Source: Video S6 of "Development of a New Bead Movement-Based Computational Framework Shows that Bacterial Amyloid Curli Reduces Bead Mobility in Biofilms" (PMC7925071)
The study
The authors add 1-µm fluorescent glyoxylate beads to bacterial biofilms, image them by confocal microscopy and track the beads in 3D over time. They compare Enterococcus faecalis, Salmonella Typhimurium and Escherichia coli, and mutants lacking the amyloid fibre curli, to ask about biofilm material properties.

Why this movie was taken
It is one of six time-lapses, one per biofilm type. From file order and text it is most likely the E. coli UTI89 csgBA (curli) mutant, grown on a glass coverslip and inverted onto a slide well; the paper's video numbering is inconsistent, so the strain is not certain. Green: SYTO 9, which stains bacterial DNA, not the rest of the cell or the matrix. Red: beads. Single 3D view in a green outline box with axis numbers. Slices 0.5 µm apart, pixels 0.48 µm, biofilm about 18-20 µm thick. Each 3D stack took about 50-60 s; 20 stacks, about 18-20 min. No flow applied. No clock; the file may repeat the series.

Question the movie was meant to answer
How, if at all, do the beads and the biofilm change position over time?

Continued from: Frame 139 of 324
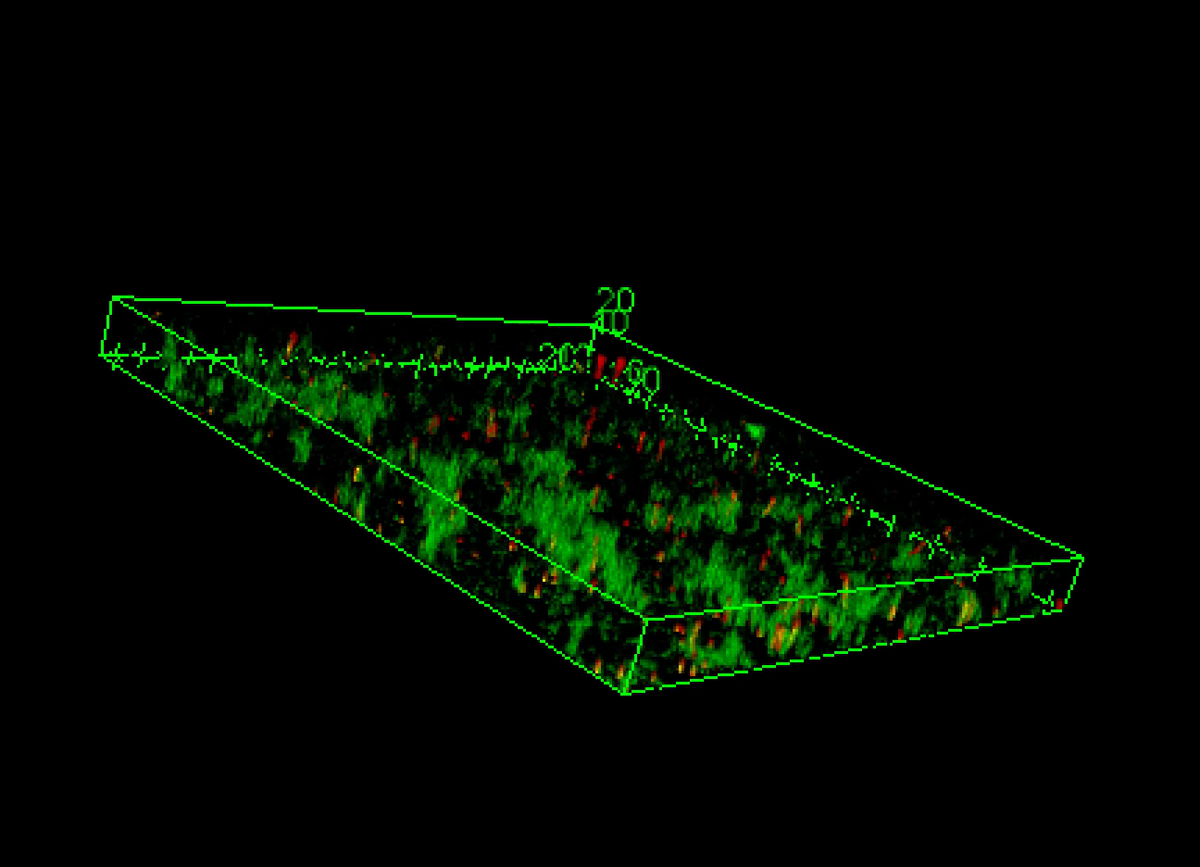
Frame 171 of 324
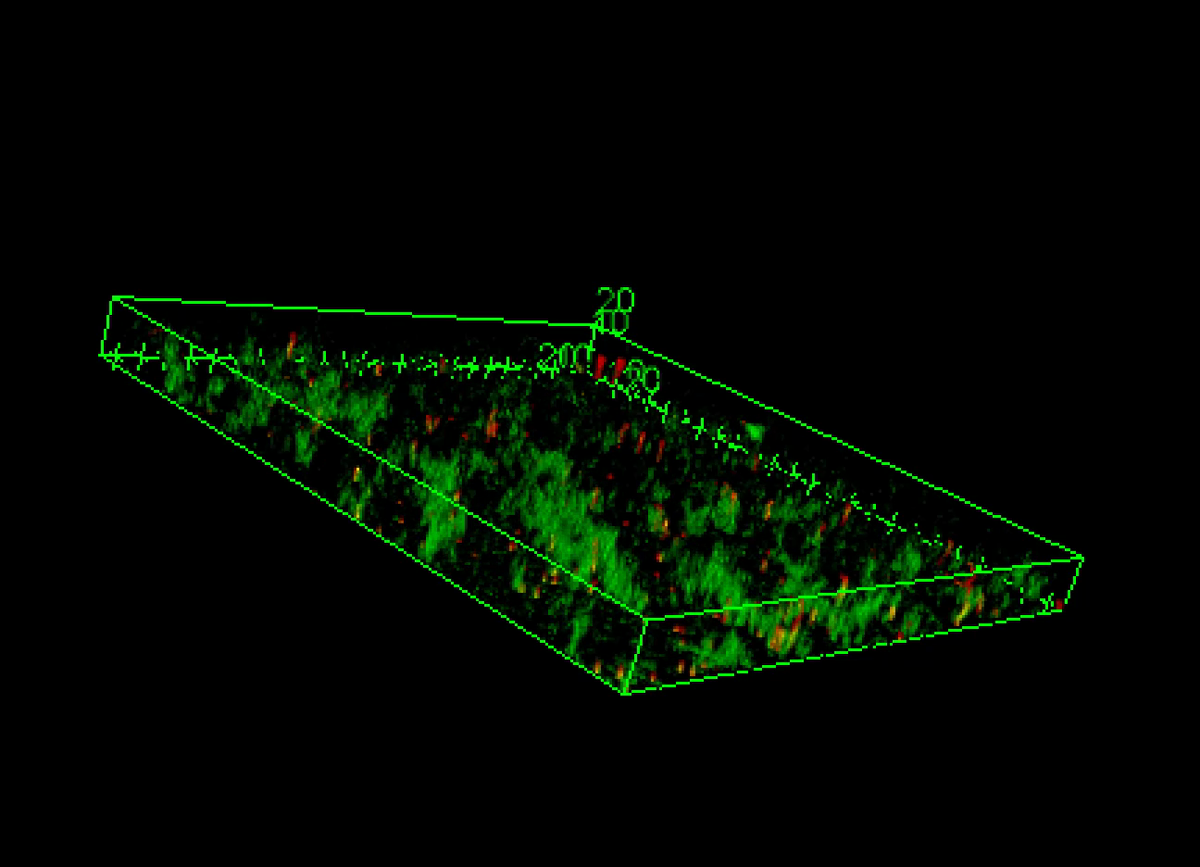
The biofilm keeps its large clusters fixed while its loosely attached beads switch between being held, rattling and escaping. The possible capture near the front corner, beside the near-edge cells, proves temporary. Its upright streak breaks into spots over the next stack, becomes a long slanted streak in the one after, and is gone now, leaving only small spots. This sequence probably records a weak hold loosening, then the bead sliding sideways during a depth scan before leaving.

Farther along the near edge, another bead leans over for two stacks and then turns more upright beside the same cells, as a flexible tether would allow. In the centre-right region, a combined bead and SYTO 9 patch appears and persists with changing shape, probably a drifting aggregate that lodged.

The beads gathered by the sparse far-right patch scatter into spots. With the far-corner pair unmoved, this fits thermal motion against uneven, weak bonds, though swimming cells could also push beads.

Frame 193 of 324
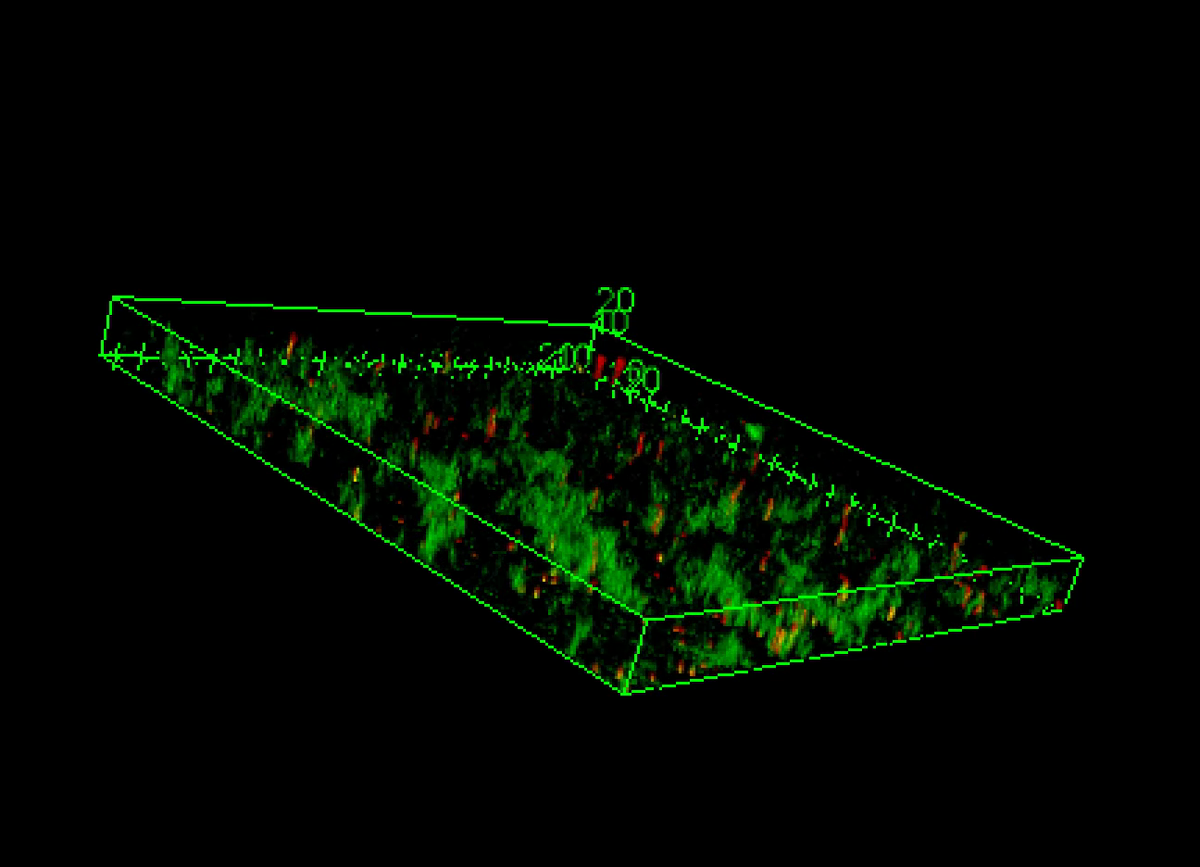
The biofilm still lets beads move within small neighbourhoods, and the exchange is now concentrated in the sparse far-right region. Beyond the near-right clusters, two separate bead streaks persist into the next stack. By the stack after, the one nearer the clusters is gone from its place and the other has become a single long, slightly bent streak. The long streak carries at least as much bead signal as the two together did, and its far end sits where the farther bead already stood. Probably the nearer bead shifted several micrometres into line with a held neighbour. It had already been edging that way over the preceding few stacks, which looks like slow movement through soft matrix rather than free diffusion.

At the right-hand end, a long slanted streak with SYTO 9 signal breaks into shorter pieces, while signal farther back gathers into a tall streak, so weak holds keep failing and re-forming. The bead-bearing patch at centre-right narrows to a more upright streak in place, supporting lodging with residual wobble.

Thin SYTO 9 arms beside the near-right clusters also change shape, suggesting loose cells move too. Several beads within those clusters stay put, so mobility still tracks local confinement, with no sign of bulk flow.

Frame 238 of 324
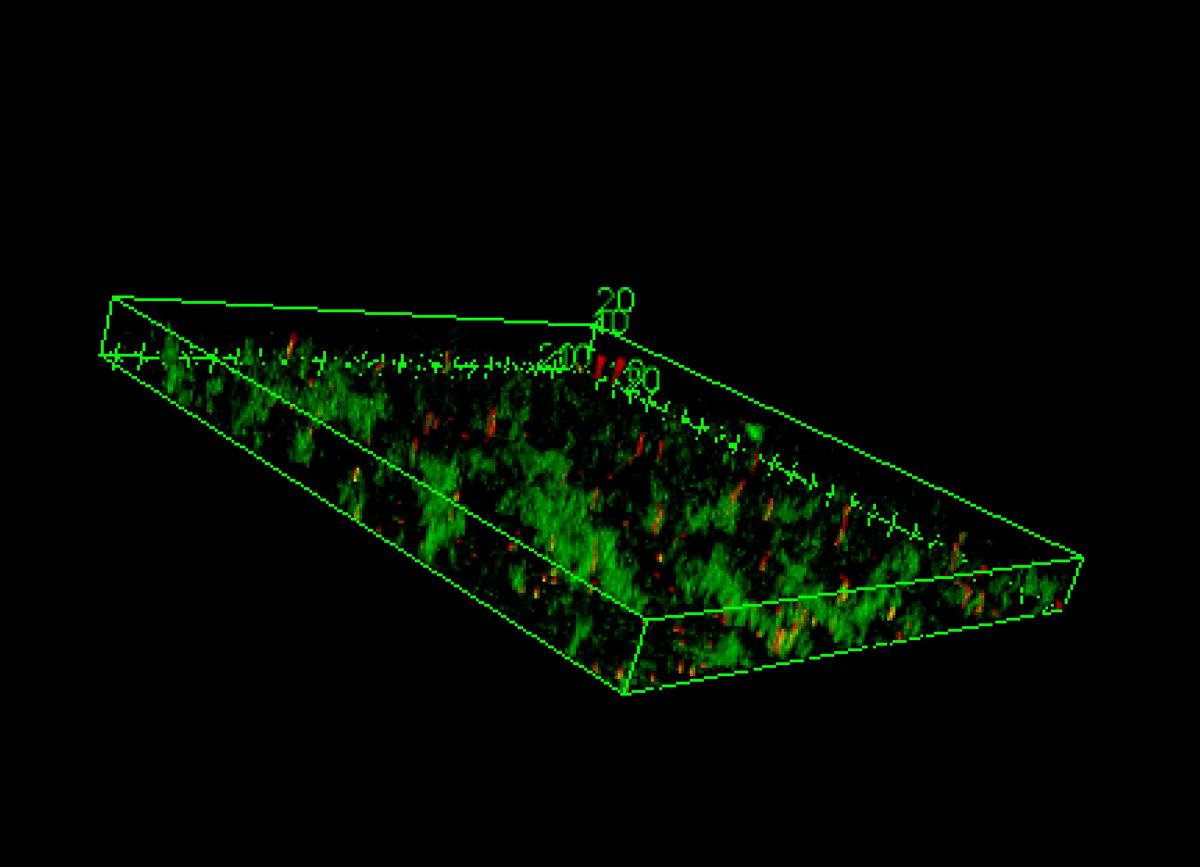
The biofilm adds only two new stacks here, then the movie runs backward. The current arrangement matches the previous one in both beads and fine SYTO 9 detail, and the intermediate state recurs on the way back. Thermally driven beads would not retrace their steps together, so this is playback reversal, not elastic recoil, and later returns or recaptures should not count as new biology.

Before the turn, the loose fraction was still moving. At the sparse right-hand end, the tall bead streak gave way to a slanted one and then a short spot farther out, consistent with a bead working free. Beside it, one of two bead-bearing pieces faded, and behind the central cluster neighbouring streaks lengthened and bent. The long far-right streak, in contrast, kept its place through both stacks, as two beads held one behind the other would.

The large clusters and many near-edge beads kept their neighbours to the end. Across all 20 stacks, however, most of them crept the same way together, by roughly 1-3 µm depending on whether the shift lies along depth or in the plane. That slow shared movement could be settling, creep or stage and focus drift, and it is small beside the jumps of the mobile beads. No rapid flow or spreading appears.

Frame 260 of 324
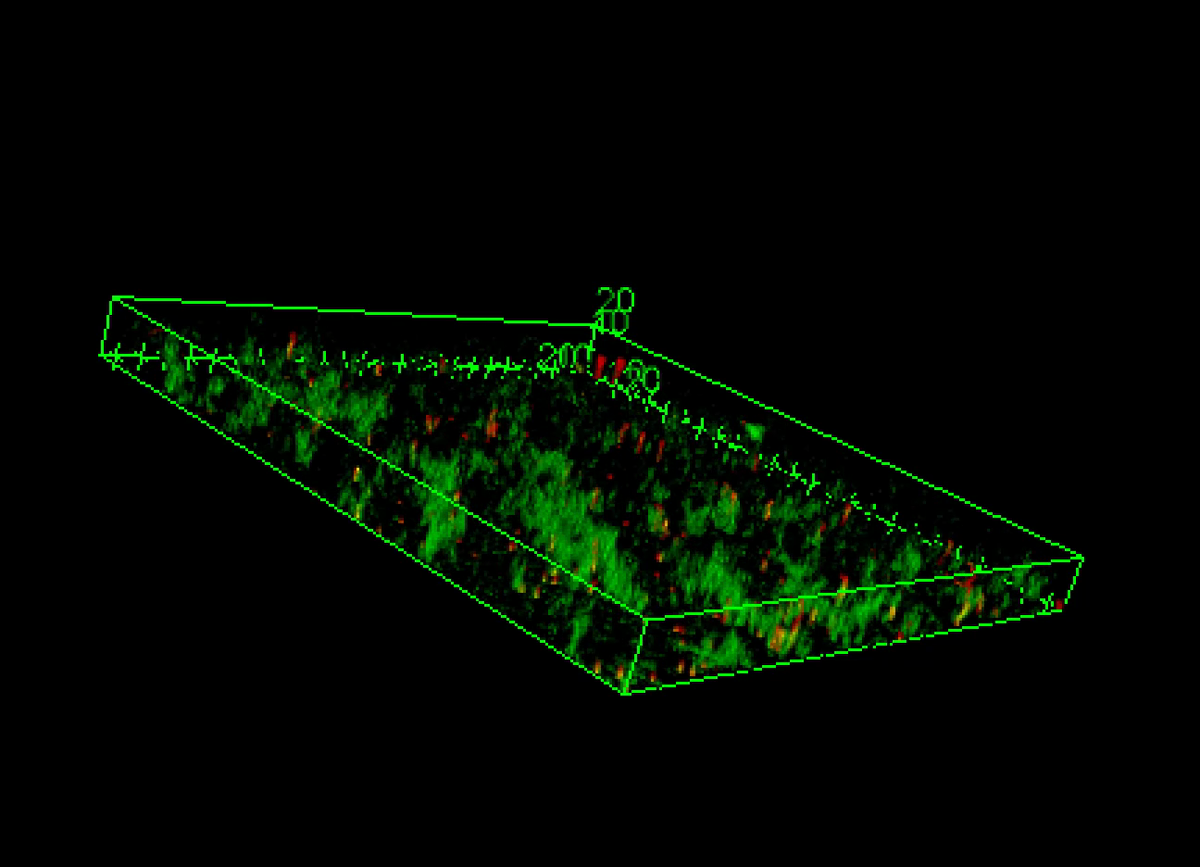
The biofilm yields no new time here; the movie keeps running backward. In the sparse far-right region, the single long bead streak returns to two separate streaks, and at the right-hand end short bead pieces rejoin into a long slanted streak with SYTO 9 signal. Both reverse changes described earlier, so neither is new separation or capture.

The replay shows one event again from the other side. The long streak's far end coincides with the farther bead's position, and its length roughly equals the two streaks together. In true order, the nearer bead therefore probably shifted several micrometres into line with a held neighbour, which means the long streak is mostly two beads and not one bead's path.

The large clusters and many near-edge beads keep their neighbours throughout, again indicating local mobility within a retained framework. Elastic recoil would not recreate so many separate arrangements in reverse order.

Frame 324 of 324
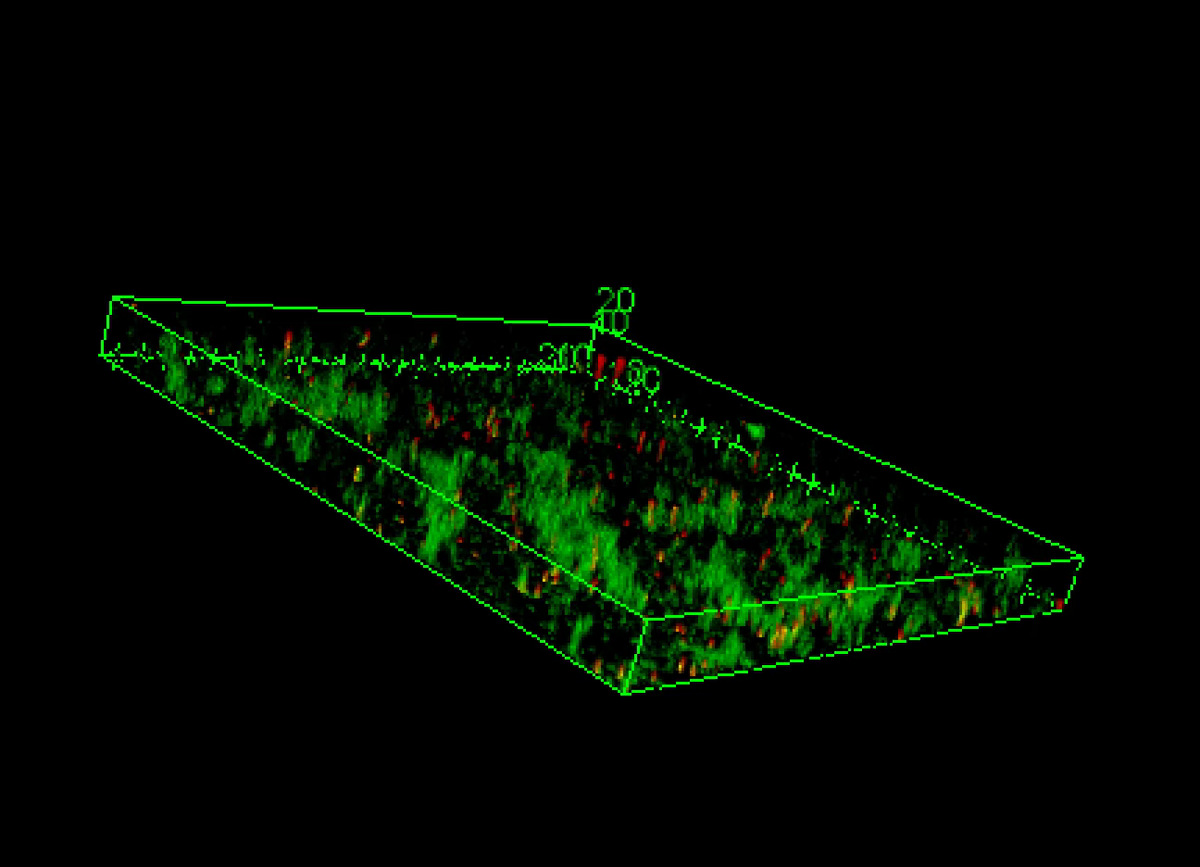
The biofilm adds no new time before the movie ends, because playback continues in reverse to a mid-series stack. Near the front corner, the long slanted bead streak reappears and then gives way to small spots. At centre-right, the broad bead-bearing patch resolves into two upright streaks beside small cell patches, the arrangement described when those beads first seemed to settle. Neither change is new release or capture.

The replay refines one event: the slanted streak's lower end overlaps a spot present before and after, so a held bead may contribute to it, and its length may overstate how far another bead slid.

Across the usable series, large clusters and many beads keep their neighbours, apart from a slow shared shift of a few micrometres at most, while other beads wobble, lodge or move away. Thermal motion in unevenly confining cells and matrix probably explains this, though swimming could contribute. Local cohesion therefore persists without rapid flow, although slow creep cannot be told from stage drift; curli's role cannot be judged without wild type.

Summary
The biofilm, probably the curli-less E. coli UTI89 mutant, behaves as a stable framework of cell clusters with loose, mobile pockets between them. Twenty stacks run from frame 2 to frame 226, about 11 frames each. From frame 227 playback reverses, so frame 324 repeats frame 113 and only the first 18-20 min are real time.

From the start to about 15-17 min (frame 193), the large clusters and many near-edge beads keep their neighbours. Around them, beads wobble, lodge or leave. A jagged streak appears in the far-right fringe at about 4 min (frame 47) and is gone one stack later, leaving a bead that was there before it. By frame 193 another bead there has moved several micrometres into line with a held neighbour. Small bead-bearing cell patches also change shape. Cells and remaining matrix probably confine beads unevenly while thermal motion shakes the weakly held ones; swimming cells could contribute. Some slanted or kinked streaks probably record sliding during the depth scan, others are beads in line.

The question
Most of the biofilm keeps its arrangement, but some beads and small cell patches do not. About 93% of bead streaks overlap one in the next stack and 65% overlap one 15 stacks later, against about 17% by chance. Beads in the sparse far-right region and among small patches change most visibly. On top of this, clusters and most held beads creep the same way by roughly 1-3 µm over the series. This slow shift may be settling, creep or stage and focus drift; it does not explain the local jumps.

The movie answers partly. It shows which regions hold beads, but one projected view with stacks nearly a minute apart cannot link fast beads or give true 3D displacements. In sibling movies, bead streaks in two dense lawns mostly change place within a stack (about 50% overlap), while those in three clumpy biofilms hold slightly better than here. Strain labels are uncertain, so curli's effect remains unanswered.

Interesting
1. Bead retention varies over a few micrometres. Cell packing may set local confinement, or some still beads may simply be stuck to glass, as the far-corner pair may be, with almost no cells around it. In Pseudomonas fluorescens biofilms, cell-poor voids are also more compliant than clusters (PMC5460257). I am fairly sure of the variation, unsure of the cause. Test: faster 3D tracking, scored by local cell density and height above the glass, with a matrix stain.

2. Some beads and SYTO 9 patches change together, notably at the right-hand end (frames 113 and 193). Cells may bind beads and move as tethered aggregates. Confidence is moderate: the cell-free corner beads show almost no SYTO 9 signal, which argues against simple bleed-through, but projection and scan distortion could mimic it. Test: a constitutive fluorescent protein, and a non-motile strain.

3. SYTO 9 signal in the sparse areas falls to about a quarter of its starting value by the last stack, while the densest clusters keep about 80%. Loose cells may settle, join clusters or leave. Confidence is low, because bleaching plus a display cut-off erases dim signal first, and two clumpy sibling movies also lose dim signal faster than bright. Test: repeat at lower light dose, count cells per stack and sample the surrounding fluid.

